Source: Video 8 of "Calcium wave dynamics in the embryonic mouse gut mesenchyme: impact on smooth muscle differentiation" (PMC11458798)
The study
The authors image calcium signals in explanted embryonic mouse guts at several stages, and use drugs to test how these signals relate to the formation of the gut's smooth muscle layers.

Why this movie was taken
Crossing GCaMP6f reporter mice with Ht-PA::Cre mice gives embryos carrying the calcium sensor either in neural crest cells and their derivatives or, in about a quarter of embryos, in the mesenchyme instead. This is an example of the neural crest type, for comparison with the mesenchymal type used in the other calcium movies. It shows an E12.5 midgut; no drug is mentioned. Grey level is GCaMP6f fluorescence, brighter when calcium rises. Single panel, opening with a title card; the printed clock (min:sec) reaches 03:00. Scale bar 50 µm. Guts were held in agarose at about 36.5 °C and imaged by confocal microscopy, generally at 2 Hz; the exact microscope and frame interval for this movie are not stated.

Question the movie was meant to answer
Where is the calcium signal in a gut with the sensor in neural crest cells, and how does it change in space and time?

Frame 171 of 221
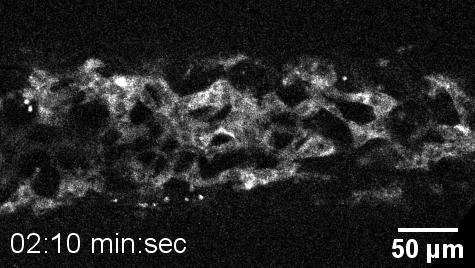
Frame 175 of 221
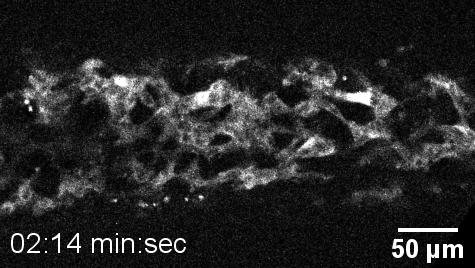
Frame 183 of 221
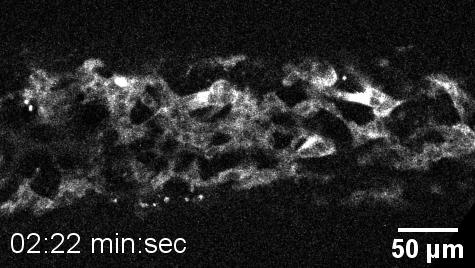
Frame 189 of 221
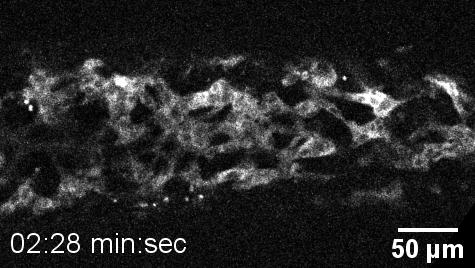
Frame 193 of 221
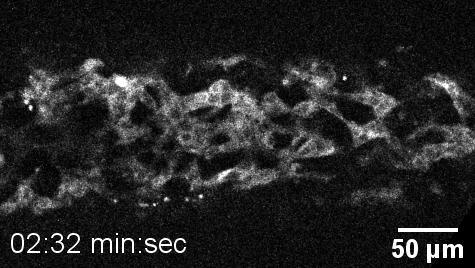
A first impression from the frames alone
Delayed recruitment starts far from the contact, and the first cell rises again. The neighbour lights up 7–9 s after the wedge, beginning at the rim away from their shared border. As it peaks, the wedge's tapering end brightens a second time, and both recover almost in step by 02:32. Plain calcium inflow would start at the contact. A triggered response at a receptor-rich or store-rich pole, followed by feedback to the wedge, could explain the order. The order is seen; two-way signalling is inference, and an overlapping third cell is an alternative.

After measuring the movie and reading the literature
Neighbouring gut nerve precursors flash in sequence
In one pair of touching nerve-precursor regions in an embryonic mouse gut, the second lit up with calcium about 11 seconds after the first and slightly later at the contact than at one rim, but such timing is no commoner than chance here and signalling between them is untested.

The tests that could prove cell-to-cell signalling (3D imaging with membrane label, stimulating one cell, blocking gap junctions or P2 receptors) cannot be run on this movie, and two tests that could be run came out against the strong reading. Over the whole neighbour, onset time has no relation to distance from the wedge (near quarter 183.2, far quarter 183.0, rho 0.02), and 0 of 5 measurable adjacent pairs light far side first by half a second or more.

What is seen, in one pair, is narrower. Around 02:09 a wedge-shaped neural crest cell lights up, starting at its contact end at frame 170 and reaching its taper by 172. The touching region follows at frames 181-184, about 11 s later rather than 7-9 s. There, the lower rim reaches half-rise at 181.75 and the strip at the contact at 183.8. But the process farthest away is also late, so the start lies between. The wedge's taper dips and rises again by 33 grey levels, against 0.3 ± 5.4 elsewhere, while dark gaps beside it stay flat. No whole-footprint second rise appears in 29 measurable events, though that measure also misses the taper's, so it is weak. Frames are unique and stable.

The anatomy is uncertain. The "neighbour" wraps a bright-at-rest region that barely responds, and two small nuclei sit near the contact. A nucleus at the contact could itself delay the signal there. Pixels at the upper contact stepped up with the wedge, some 8 s before the main response. They may be wedge margin, an overlapping process or an early weak response. The wedge body is clipped.

Timing across the field gives no support for coupling: with the pair counted as two events, adjacent events follow within 15 s 4 times against 3.3 expected (p = 0.42). These tests are small and do not exclude it. One other follower, 4 s after the wedge, lights near side first, which would fit simple local spread.

My best account is spontaneous, internally started transients with coincidental or weakly linked timing (about 0.5), then overlapping cells (0.25), one-way triggering (0.17) and two-way signalling (0.05). All causes are inference.

The source paper calls the activity local and uncoordinated, and Figs 2-4 do not show this experiment. The nearest paper opened, PMC12876838, reports mostly single-cell events with rarer spread to neighbours. What remains new is a local contact lag and a taper re-rise in one pair, too little for a mechanism.

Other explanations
(a) Overlapping or multiple cells, about 0.25. Rim, top arm and part of the taper signal belong to another cell wrapping a silent one. For: flat core; two nuclei; a top arm that rises with both events; re-rise strongest relative to first rise at the tip (ratio 0.60 falling to 0.00), though clipping biases this. Against: no 3D or membrane data; fluctuations outside events could not assign regions (all |r| at or below 0.25).

(b) One-way triggering (ATP or gap junction), about 0.17. For: adjacency; early step at the upper contact; the (331,77) follower, near side first; purinergic waves known in these cells. Against: 11 s delay; no excess of adjacent following.

(c) Two-way signalling (the reader's), about 0.05. For: taper re-rise with the neighbour's rise. Against: one pair; clipped core; no overall far-first order; a shared drive or overlap would look the same.

(d) Artefact (drift, duplicates, spill), under 0.03: rejected. Clipping still limits the wedge.

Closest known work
PMC12876838 (opened by keyword; Nat Commun 2026), nearest opened paper: GCaMP6f in mouse ENCCs ex vivo. Mostly asynchronous single-cell events; transients sometimes propagate radially to neighbours, about 100-1000 times less often; ATP promotes waves. Same: cells, sensor, both behaviours. Left as new: only a local contact lag and a taper re-rise in one pair, not found in the passages read.

Hao et al. 2017, Dev Biol 428:74 (not opened; known through): purinergic ENCC calcium waves. May hold pair-level detail I could not check.

PMC11363105 (opened by keyword): TTX-resistant ENCC activity at E11.5, unsynchronised across ganglia at E18.5. No pair analysis found.

PMC3706728 (opened by keyword): astrocyte model with local nucleation giving single-cell and intercellular events. Differs: model, other cell type.

PMC2928752 (abstract only): gap-junction IP3 triggering in astrocyte networks.

PMC10418201 (opened by keyword): reference-list hits only.

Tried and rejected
Drift, duplicate frames, optical spill: rejected. NMF: components changed with rank, not used. Fluctuation correlation: uninformative. Second-rise search in a check: several ROIs missed their cells; replaced by a whole-footprint search, 0 of 29. That search averages whole footprints and so could miss a rise in one process: it gives 7% for the wedge, while the taper trace alone dips about 35 of 131 grey levels (27%). It is therefore weak evidence against. The large early cell and its ring-shaped neighbour also brighten in sequence, but the ring's mask was empty in a check, so that pair is unmeasured. The big-cell pairs in a check use a hand-set start frame and a clipped cell. Spread for c200_96 in a check failed (wrong object). Whole-field burst: at chance.

